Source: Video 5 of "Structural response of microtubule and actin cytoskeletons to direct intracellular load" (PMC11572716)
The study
The authors inject a small amount of ferrofluid into the nucleus of living Chinese Hamster Ovary (CHO) cells and pull on it with magnetic tweezers (nanonewton forces). The load passes from the nucleus to the microtubules, and they study how the microtubule and actin cytoskeletons respond structurally.

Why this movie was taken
It belongs to the analysis of individual microtubules in the compressed region of the cell, focusing on ones that were nearly straight before force was applied and are loaded along their axis. Single greyscale panel, a small cropped region; the bright filaments are microtubules labelled with EGFP-tubulin (spinning disk confocal). Actin and the magnetic force are not shown. The cell is probably untreated, as no drug is mentioned in the caption. One frame per second, 200 frames; the printed clock (min:s) runs from 00:00 to 03:19. Scale bar 2 µm. The times when force is switched on and off, and its direction in the frame, are not stated for this movie.

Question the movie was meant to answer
Does the shape of a single, initially nearly straight microtubule change when it is compressed along its axis, and if so, how and over what length scale?

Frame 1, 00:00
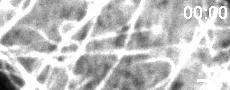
This patch of CHO cytoplasm is threaded by microtubules, stiff hollow tubes of tubulin made visible by EGFP-tubulin, which grow and shrink at their ends, carry motor traffic and help position the nucleus. An isolated microtubule stays straight over millimetres against thermal agitation, so tight bends inside a cell imply active forces or constraints. In other cells, motors and actin flow supply such forces, while the surrounding elastic network supports microtubules sideways, so that compressed ones buckle in short waves of a few micrometres rather than one long arc. The experiment will pull the nucleus with ferrofluid and ask whether a nearly straight microtubule pushed end-on does the same.

The network here is dense and already under uneven stress. Most filaments run obliquely and fairly straight, the thickest probably being several microtubules side by side. One crosses them almost straight through the middle of the region, a plausible candidate for axial loading. Yet below it another turns sharply into a hook, and a small loop sits beside an oblique bundle, so some microtubules are strongly bent at the outset. Whether force is already on cannot be told from this frame; it is probably the pre-load state. Actin, the likely lateral support, is unlabelled.

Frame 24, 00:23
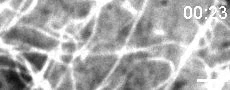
The network is entering compression, and the onset is abrupt enough to suggest that the magnet was switched on at about 00:20. Until then change was gradual: the small loop beside the oblique bundle came apart by about 00:10, and a short microtubule crossing the upper middle shortened and faded, consistent with depolymerisation, though it may have left the focal plane.

Between 00:20 and 00:21 the microtubules nearest the dark zone at lower left jump together toward the middle, and by 00:23 they have moved about 0.4 µm, while the thick oblique bundle and the hooked microtubule opposite barely move. The space between them therefore shortens roughly along the candidate microtubule, whose far segment now bows gently where it had been nearly straight, while its crossing point stays put. Bending confined to part of its length suggests lateral restraint from crosslinks or actin, as in other cells. An oblique neighbour also curves. Nuclear displacement is the likely source of the push, but the nucleus is not identifiable here.

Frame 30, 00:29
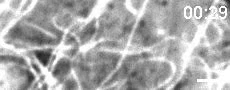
The load is now reaching deeper into the network, and microtubules on the near side are buckling. A rounded body with a smooth edge advances into the former dark zone, probably the displaced nucleus, although its diffuse glow is unexpected because tubulin is normally excluded there; in another pulled cell from this study a similar glow fills part of a dark, probably nuclear region within seconds. The microtubule junction ahead of it moves steadily by about 0.4–0.5 µm in six seconds, narrowing the pocket between filaments, whereas the central crossing shifts only about 0.1 µm. Displacement is therefore absorbed over a short distance, as expected in a crosslinked, viscoelastic cytoplasm.

Along the candidate, a strand between the junction and the crossing rises into an arch from 00:24, while another stays nearly straight, so this segment probably held at least two microtubules. Beyond the crossing, the earlier bow sharpens, with its far end fading, perhaps out of focus. Bends a few micrometres long on either side of the crossing fit lateral restraint. Beyond the thick bundle, another microtubule also bows outward.

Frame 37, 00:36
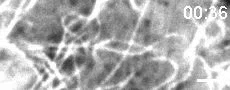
Compression is now concentrating into a few-micrometre stretch of the candidate, which answers by bending sideways rather than sliding as a rod. Its two strands separate steadily around the oblique microtubule, one arching and the other sagging, to enclose a lens nearly 4 µm long and about 0.7 µm wide. The lens's near end advances by roughly 1 µm and bends sharply down, while the original crossing shifts only 0.1–0.2 µm, supporting lateral restraint, although actin is unseen. The link to the far bow fades; breakage, depolymerisation or loss of focus could explain that.

The near junction still advances by about 0.7 µm, and the thick bundle opposite now kinks, so strain is reaching the far side. Meanwhile a short microtubule shortens mainly from one end at roughly 0.4 µm/s, consistent with catastrophe and depolymerisation, which need not be force-driven. The advancing body's glow brightens and its edge blurs, making the nuclear identification less secure; displaced, tubulin-rich cytoplasm may contribute.

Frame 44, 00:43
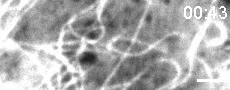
The candidate microtubule keeps absorbing the push by bending more tightly. The near end of its lens advances steadily by nearly 1 µm in seven seconds, while the crossing with the oblique microtubule shifts only about 0.1 µm, so the lens shortens from nearly 4 to just under 3 µm and its near end rounds off.

Beyond it, the faded link to the far bow reappears as a continuous curve, so loss of focus, not breakage or depolymerisation, now best explains the earlier gap. Lower strand and bow together form an S, with trough and crest about 3 µm apart: a short-wave buckle, as expected if the surrounding network restrains the filament sideways.

On the near side, microtubules ahead of the advancing bright body crowd together, and others curl into a rounded loop 2–2.5 µm across, so compression is still strongest there. A darker patch emerges behind the body's bright front; this is probably the tubulin-poor nucleus pushing compacted, tubulin-rich cytoplasm ahead of it, but that remains a guess.

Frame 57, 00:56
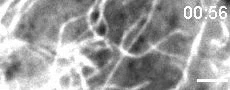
The compressed network is now rearranging its connections as well as bending. The candidate's lower strand keeps its S-shaped buckle, with trough and crest still about 3 µm apart, and its tight near bend advances more slowly, about 0.9 µm in 13 s, until it reaches the nearly fixed crossing.

The upper strand leaves the lens: its trailing part disappears toward the far junction while a similar length extends beyond it. A short microtubule sliding through would explain this, as would growth at one end with loss at the other. Another strand appears alongside the oblique microtubule, lengthening by nearly 1 µm in a single second, too fast for ordinary polymerisation, so it probably swung or moved into focus.

Near the advancing bright mass, the loop narrows and dark, tubulin-excluding bodies, possibly organelles, are displaced forward. On the far side, the thick bundle loses its kink and the hook opens, showing that shape changes there are partly reversible.

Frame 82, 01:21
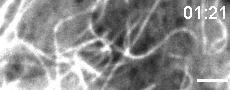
The push has largely stalled on the near side: the crowded junction no longer advances, and one neighbouring bend slips back about 0.4 µm. The far side still creeps forward by 0.1–0.2 µm, so force probably still acts and is nearly balanced by the cytoplasm. The candidate does not straighten. Its S-shape persists with trough and crest still about 3 µm apart, while the height between them grows from about 1.5 to 1.7 µm and its far crest rounds and curls over, so bending continues or spreads even without obvious further advance. Crosslinks at the almost fixed crossing, or a slowly relaxing surrounding network, could hold this shape.

Microtubules around it turn over and regroup. The thick bundle splays, then loses one component from about 01:08: its end retreats roughly 2–3 µm in 13 s, consistent with depolymerisation, though sliding or loss of focus remains possible. A filament that touched the candidate also separates and fades, yet the buckle barely changes, so that contact was not essential support. The hook recurs, so its earlier opening was not lasting recovery. The near-side glow thins, revealing distinct filaments, probably as compacted tubulin-rich cytoplasm disperses or shifts in depth.

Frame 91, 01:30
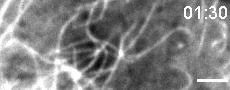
The compressed network now recoils abruptly, probably because the magnet was switched off at about 01:25, roughly 65 s after the push began. The crowded near-side microtubules fall back toward where the push came from, with a sharp jump between 01:25 and 01:26 and about 0.6 µm in all by 01:30. The crossing follows by about 0.4 µm and the far crest by about 0.2 µm, so displacement again fades with distance. The earlier stall therefore more likely reflected force balanced by cytoplasm than force already removed.

The candidate starts to change shape but has not yet lost height. Its single trough opens from 01:28 into two faint strands, one shallower and one deeper, so overlapping microtubules probably part here; the stretch up to the crest straightens, and trough and crest separate slightly. The crest remains curled, so relaxation is partial and strongest near the released load, as expected if crosslinks or a viscous, remodelled network still hold the far part. The dimming near the crossing fits this parting, or a slight loss of focus.

In the reopening pocket, separate filaments fan out against darker cytoplasm, consistent with crowded microtubules being drawn apart and tubulin-rich material withdrawing, although a depth shift could contribute. A sharply angled neighbour also relaxes into a smooth arc, suggesting stored elastic strain.

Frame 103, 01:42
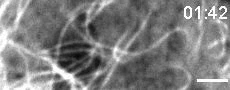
The network is still relaxing, but the fast recoil has given way to slow creep, as expected for a viscoelastic cytoplasm whose elastic part springs back first while crosslinked or viscous parts yield later. The thick near-side bundle falls back another 0.5 µm or so in 12 s, after about 0.6 µm in the first five seconds, and its kinked path straightens into an almost direct line. The bright node at the crossing follows gradually by about 0.3 µm.

The candidate loses most of its trough: its brighter path past the crossing is now a shallow curve, while a faint loop beside the crossing probably marks a second strand or a persistent sharp bend. The far crest creeps back by only 0.1–0.2 µm and stays curled, so shape recovery remains strongest near the released load.

In the pocket, microtubules spread into a fan of gently arched, separate filaments. A short one across them vanishes by 01:34, through depolymerisation, swinging aside or leaving focus.

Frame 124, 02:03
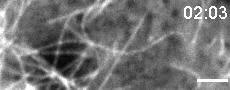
The network keeps creeping back at an ever slower rate, and its microtubules are unbending as the slow, viscous or crosslinked part of the cytoplasm yields. The small loop beside the crossing fades away by about 01:55–01:59, so the candidate now runs through the crossing as one smooth curve. Its far crest slips back by about 0.3 µm and flattens, and its curled-over end has largely disappeared, though that end may have left focus. A shallow S remains, with trough and crest still roughly 3 µm apart: the buckle loses height more than it changes spacing.

Relaxation now reaches the far side, where a hooked microtubule opens into a gently bent line, mostly after 01:49. In the widening pocket, one fan filament vanishes by 01:49 while the crossing filaments straighten, and the thick near-side bundle splays, suggesting that crowding there is easing. A microtubule end appears above the pocket by 01:47–01:49 and then extends about 0.5 µm, through slow growth or backward drift with its neighbours.

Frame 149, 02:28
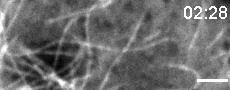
The candidate microtubule continues to unbend slowly, without an abrupt recoil, suggesting that its surroundings are still yielding. Its far crest sinks and its trough rises slightly, reducing the height between them from about 1.3 to 0.8 µm, while their spacing stays near 3 µm. The curled far end fades by depolymerisation or loss of focus, so part of the apparent flattening could be lost length.

Ongoing turnover increasingly reshapes the network. A curved neighbour that merged with the candidate beside the pocket straightens into a steep filament crossing it. A gap of about 1 µm below the candidate fills within about two seconds, from 02:12 to 02:14, joining it to a bright contact. That is faster than the roughly 0.35 µm/s measured for microtubule growth in 3T3 fibroblasts (PMC6698575), so an existing strand probably swung into line or into focus, although fast growth is not excluded. The filament paralleling the oblique microtubule disappears by 02:20, and a pocket strand detaches from its bright contact and shortens by about 0.6 µm.

On the far side, the recently opened microtubule curves again into an arch. Recovery is therefore not uniform: motors, growth or local constraints may bend filaments even as the load relaxes.

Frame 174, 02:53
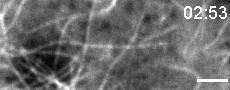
The candidate microtubule has now almost regained its initial straight form on both sides of its original crossing with the oblique microtubule, about a minute and a half after the probable release. Its trough and far crest approach each other gradually, cutting the height between them from about 0.8 to 0.2–0.3 µm. The visible far end stays nearly in place, so this flattening is real unbending rather than lost length. It fits elastic recovery paced by slowly yielding surroundings, although the segment over the pocket remains gently arched. As the trough rises, the original crossing slides only 0.3–0.4 µm along the oblique microtubule. At the second crossing, beside the pocket, the steep filament straightens and its lower half swings toward the near side.

Other microtubules behave independently. A short one beside the oblique filament lengthens at its far end by about 1.3 µm, probably by slow growth. The filament above the pocket advances its free end by about 1.7 µm while its opposite part curls into a hook, suggesting growth, sliding or motor-driven bending rather than recoil. The far-side arch also persists, so recovery remains local to individual filaments.

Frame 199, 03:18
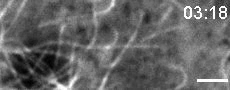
The candidate microtubule is now straight from the edge of the pocket through its original crossing with the oblique microtubule, its last height difference too small to measure, although it still arches gently over the pocket. Its short-wave buckle, roughly 3 µm from trough to crest, was therefore largely reversible. The visible far end fades back about 0.4 µm, too little to explain the straightening.

The original crossing holds, but the second one, with the steep filament beside the pocket, comes apart. A stretch of that filament just below the candidate, a little under 1 µm long, fades by about 02:57 and does not return, and from about 03:10 its upper half bows. It broke or depolymerised there, left focus, or had been two overlapping microtubules. The candidate hardly reacts, so this contact is not what keeps it straight now.

Elsewhere, ordinary dynamics and local forces dominate. The filament above the pocket draws its free end back by about 1.3 µm by 03:10. A far-side microtubule curls and straightens within seconds, then retreats about 2 µm from 03:10 to 03:18, consistent with depolymerisation, though defocus is possible. The oblique filament kinks, the far-side arch tightens, and a short hook appears against the candidate. With the network no longer recoiling, motors or actin flow probably drive this fresh bending.

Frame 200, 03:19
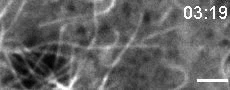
The network does not change measurably in this last second. The candidate microtubule stays straight from the pocket's edge through its original crossing and gently arched over the pocket, and the fresh hook still rests against it. The filament above the pocket keeps its free end in place; any added continuity along its faint middle stretch is too sudden for polymerisation and is probably noise or focus. This is also a caution against reading other brief fades as depolymerisation.

Over the whole movie, this nearly straight microtubule did change shape under the probable load. It bent into a short wave, roughly 3 µm from trough to crest, then mostly recovered over about two minutes, quickly at first and then by slow creep. That fits an elastic filament held sideways by a viscoelastic network, with actin a likely but unseen contributor. Load timing is inferred from motion, and turnover nearby means that not every shape change here is mechanical.

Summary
Microtubules are stiff tubes, but in cytoplasm crosslinks and surrounding material hold them sideways, so end-on compression can bend them in short waves. At 00:00 a nearly straight filament, probably at least two overlapping microtubules, crosses a dense network. At about 00:20–00:21 the near-side network jumps inward, probably because the displaced nucleus pushes it. Near-side microtubules crowd together while the crossing shifts only a few tenths of a micrometre, so displacement fades over a short distance. By 00:36 the strands have separated and bent; by 00:43 the lower one forms an S, whose height still grows slightly while near-side advance stalls towards 01:21. Recoil begins abruptly at 01:25–01:26, about 65 s after onset: about 0.6 µm within five seconds on the near side, less further away, then slow creep until the filament is nearly straight at 02:53 and straight through its original crossing by 03:18. This two-speed recovery fits a viscoelastic network. Meanwhile other microtubules lengthen, shorten, disappear and bend independently, so turnover and local forces also reshape the region.

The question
Yes: the microtubule changes shape, bending into a short wave with trough and crest about 3 µm apart, a full wavelength of roughly 6 µm. It is nearly straight at 00:00, bent at 00:36 and strongly S-shaped from 00:43, with trough-to-crest height rising from about 1.4 µm then to about 1.8 µm just before release. At 02:28 the height has fallen to about 0.8 µm with similar spacing, and by 03:19 it is straight from the pocket's edge through its original crossing, with a gentle arch left over the pocket. The answer is clear for shape change and length scale in this filament, but partial for mechanism. Load timing and direction are inferred from abrupt motion, actin is unseen, overlapping strands weaken filament identity, and this is one example.

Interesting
First, the thick far-side bundle present at 00:00 splays from about 01:00, has thinned to separate filaments by 01:30 and has not returned by 03:19. Load may promote unbundling or depolymerisation. I am moderately sure of the loss from this plane, because one component's end can be followed retreating, but not of its cause; early display saturation and later bleaching exaggerate the thinning. Z-stacks, unloaded controls and an end marker such as EB1 would test this.

Second, a far-side microtubule is hooked at 00:00, opens, recurls by 01:21, opens again by about 02:00 and then arches tightly by 03:18; it may not be the same filament throughout. An obstacle, motors or lattice damage could maintain the curve. I am sure of the recurrent shape, unsure of the reason. Motor inhibition, or laser cutting to see whether it springs straight, would separate these.

Third, the near-side pocket fills with diffuse tubulin signal during compression, then darkens between fanned filaments from 01:26. The drop is local and starts with the recoil, so bleaching does not explain it. Tubulin-rich cytoplasm may be squeezed and withdrawn, or a tubulin-poor body such as the nucleus may move through the focal plane: in another pulled cell from this study, a bright patch appears in a dark, probably nuclear region within seconds of the pull, and a dark rounded body shows again beside it after the network springs back. Confidence in the cause is low. An inert soluble dye with organelle and nuclear markers would help.

